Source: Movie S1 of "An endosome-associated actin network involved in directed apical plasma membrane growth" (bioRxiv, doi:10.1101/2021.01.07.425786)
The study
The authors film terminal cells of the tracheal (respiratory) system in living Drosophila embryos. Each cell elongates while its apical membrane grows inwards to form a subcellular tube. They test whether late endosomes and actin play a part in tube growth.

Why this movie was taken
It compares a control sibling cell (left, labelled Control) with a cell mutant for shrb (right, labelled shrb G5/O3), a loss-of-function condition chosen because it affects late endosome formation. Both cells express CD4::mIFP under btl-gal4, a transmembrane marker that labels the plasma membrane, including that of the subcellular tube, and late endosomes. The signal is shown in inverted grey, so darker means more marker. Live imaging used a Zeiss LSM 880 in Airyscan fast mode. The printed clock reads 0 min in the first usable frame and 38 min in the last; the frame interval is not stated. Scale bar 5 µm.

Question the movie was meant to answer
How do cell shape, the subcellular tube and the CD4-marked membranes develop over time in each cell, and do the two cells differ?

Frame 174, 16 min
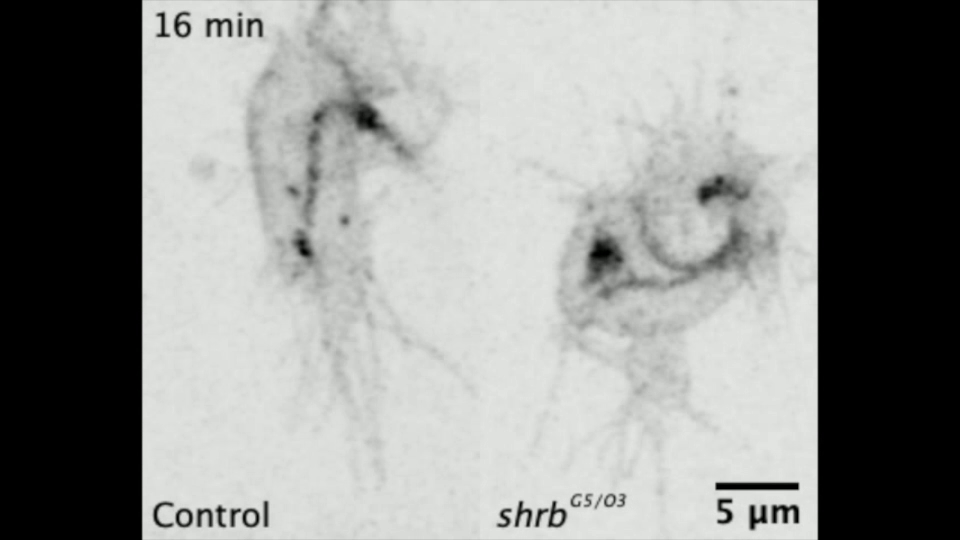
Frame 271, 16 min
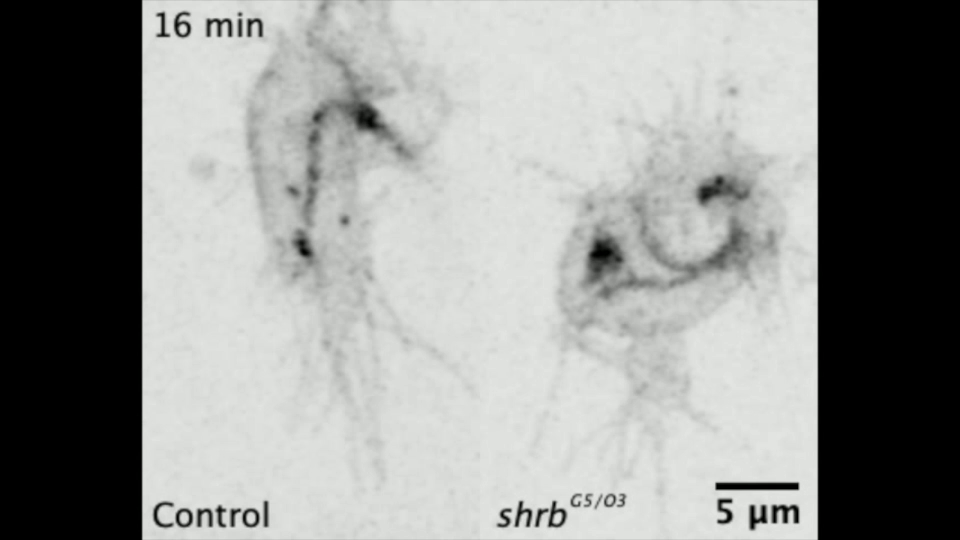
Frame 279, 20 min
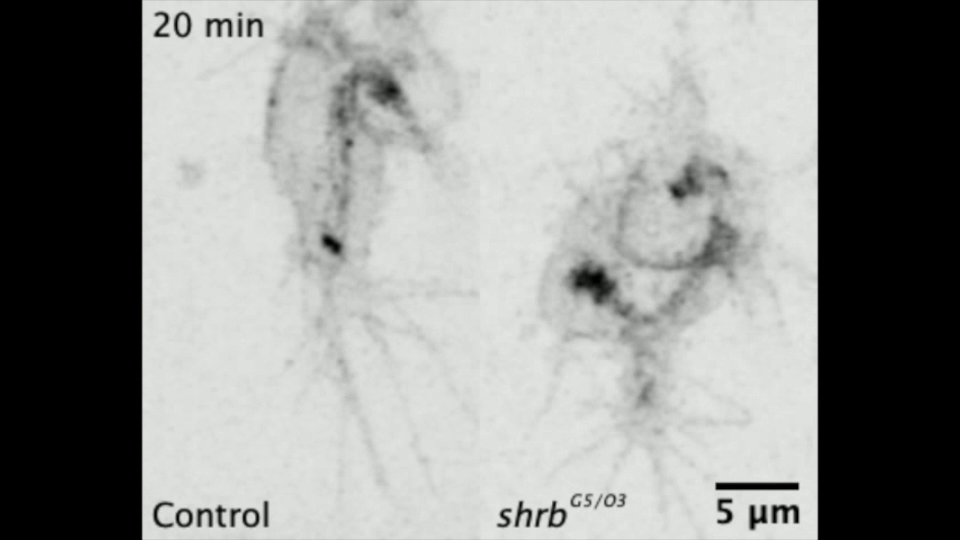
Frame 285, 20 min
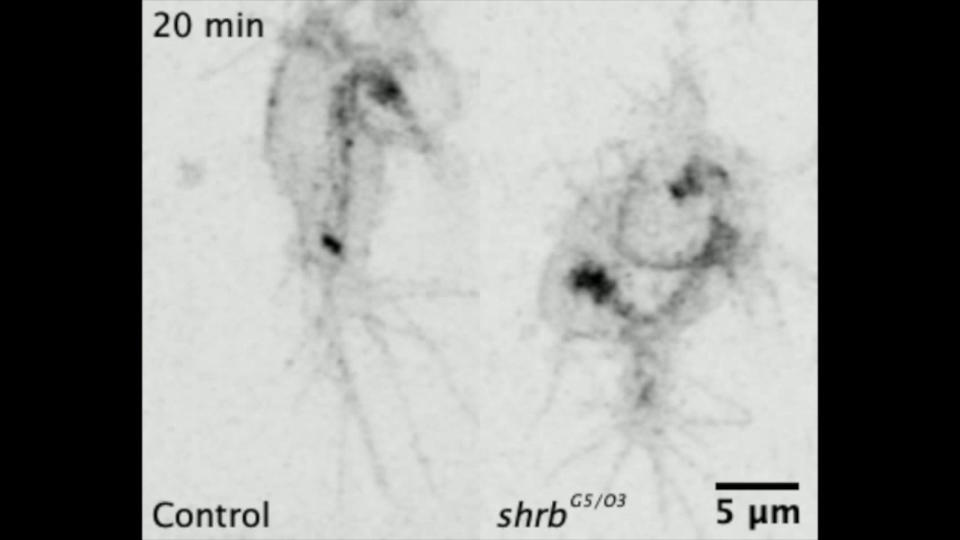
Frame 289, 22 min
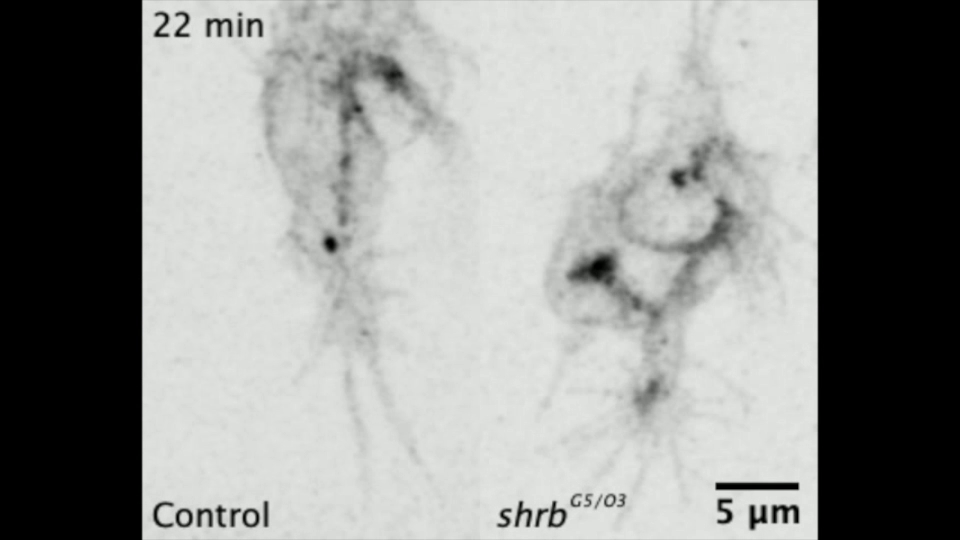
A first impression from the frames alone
The side of the mutant tube is drawn into the outgrowth while its tip stays beside the large CD4 body. Frames: at 16 min the strand runs sideways to the large clump, where an asterisk is placed. By 18 to 20 min it bows into a V pointing into the stalk, and a stem joins the apex to the stalk compartment by 36 min. The authors' tip label at 38 min is still beside the clump. Inference: the tube shaft, not its tip, is coupled to whatever pulls toward the leading side. This would mean the mutant keeps a pulling machinery but loses its attachment site, rather than losing tube growth.

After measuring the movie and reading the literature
Mutant cell's sideways tube becomes a Y
In one shrb mutant breathing-tube cell a sideways tube bends into a V over the cell's outgrowth and gains a stem, matching misguided and branched tubes the authors already draw, and the movie does not show that the outgrowth pulls on it.

The mechanism proposed here, a tube shaft pulled by the outgrowth, needs an apical marker, an actin marker and a laser cut in shrb cells. None can be run on this CD4-only movie, and only one shrb cell is filmed. What follows is what that one cell shows.

In the embryonic fly trachea a terminal cell normally sends its intracellular tube down the outgrowth that the cell extends. In this mutant cell the two part company. At 16 min a CD4-marked strand runs sideways to a large CD4 mass, where the authors put their tip mark. By 18-20 min the strand is a V whose point sits at the base of the outgrowth, and at 38 min the tip label is still beside the mass. Depth of the V grows from 1.8 to 5.6 µm. A stem toward the stalk compartment is seen intermittently from 20 min, at background contrast at 4 of 10 time points, and matches the tube limbs in brightness only at 36-38 min (0.91, 0.99). The same measurement on an unbranched wash-RNAi bend gives 0.27-0.36 at 6 of 6 time points.

The verb 'drawn' is not established. The apex shifts 1.1 µm (0.45-1.74) toward the stalk early on, without a drift reference, and then does not advance; later the two ends move away from it. Relative to dorsal cell length, V depth shows no significant early rise (0.27, range -0.15 to 0.67) and no detected later trend. Stretching of the whole cell can account for it within error.

Bends of this kind occur elsewhere in the paper. A wash-RNAi cell and a GrabFP cell have U/V tubes at the outgrowth without a bright stem. Bifurcated control tubes have the V with a true branch, and cuts ahead of them recoil faster than in single tubes (n=5 versus 7), so a ventral branch can be under tension in controls. Two lambda-btl cells with apical Par3 form a secondary ventral branch after CD4 vesicles appear ahead.

The end state is already reported: Fig 1B is this cell's last time point, the text says shrb tubes curl dorsally or branch aberrantly and cites this movie, and Fig 7A draws both forms. I infer a misguided tube starting a secondary branch (about 55%); folding without a branch (25%), projection artefact (12%) and active pulling on the shaft (8%) remain. Following an apical marker in several shrb cells past 38 min would decide whether the stem is a tube.

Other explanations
(1) Unbranched folding as the cell narrows and elongates, the line below being stalk membrane or endosomal material; about 25%. For: no detected trend in depth/dorsal-length ratio from 18 to 38 min and no significant early excess; unbranched U/V bends at the outgrowth's base in wash-RNAi and GrabFP (Fig 2G). Against: limb-bright stem at 36-38 min; sharp angle. Folding may also accompany branching.
(2) The first reader's idea: shaft actively pulled by a retained machinery that lost its tip attachment; about 8%. For: apex shift of 1.1 µm (0.45-1.74) toward the stalk, pointed V. Control precedent: cuts ahead of bifurcated tubes (n=5) recoil faster than single tubes (n=7), with later collapse of the ventral tube in 3/5, and in the one cell of Fig S4B the bend rounds. Against: the apex does not keep advancing; the shift has no drift reference; no force or actin data in shrb cells. Reduced actin at endosomes is reported for Vha and wash, whereas actin is high around Shrb::GFP overexpression aggregates, so actin in the shrb mutant cannot be inferred either way.
(3) Projection artefact (superposed stalk edges or membrane imitating a stem); about 12%, mainly plausible at 20-24 and 30-32 min.

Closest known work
Nearest: the source preprint itself (opened): same cell, same Y end state, same tip placement, and Par3-marked precedents in lambda-btl; it gives no time course for the shrb V and no pulled-shaft reading. PMC7429744 (Mathew 2020, opened, passages read): shrb terminal cells with large CD4 accumulations and poor basal growth; no V in those passages. PMC7661041 (Ricolo and Araujo 2020, opened, passages read): extra lumina arising from a pre-existing lumen under Shot overexpression, and U-turned lumina cited for rhea and btsz; other genotypes. Left as new: only the timing and measurements in one shrb cell.

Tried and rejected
Unconstrained clump-to-root tracing jumped to the overlying arc at 14, 20 and 38 min; replaced by waypoint tracing. Straight stem profiles understate a curved stem; replaced by path contrast with null paths, the limb as positive control and a wash-RNAi bend as negative control. 'Apex continuously pulled ventrally' rejected. My own earlier statement that the first kink exceeds general elongation was withdrawn: the error simulation includes zero. 'Stem only by 36 min' corrected to intermittent from 20 min and limb-like at 36-38. Published journal version searched and not found in the open set.

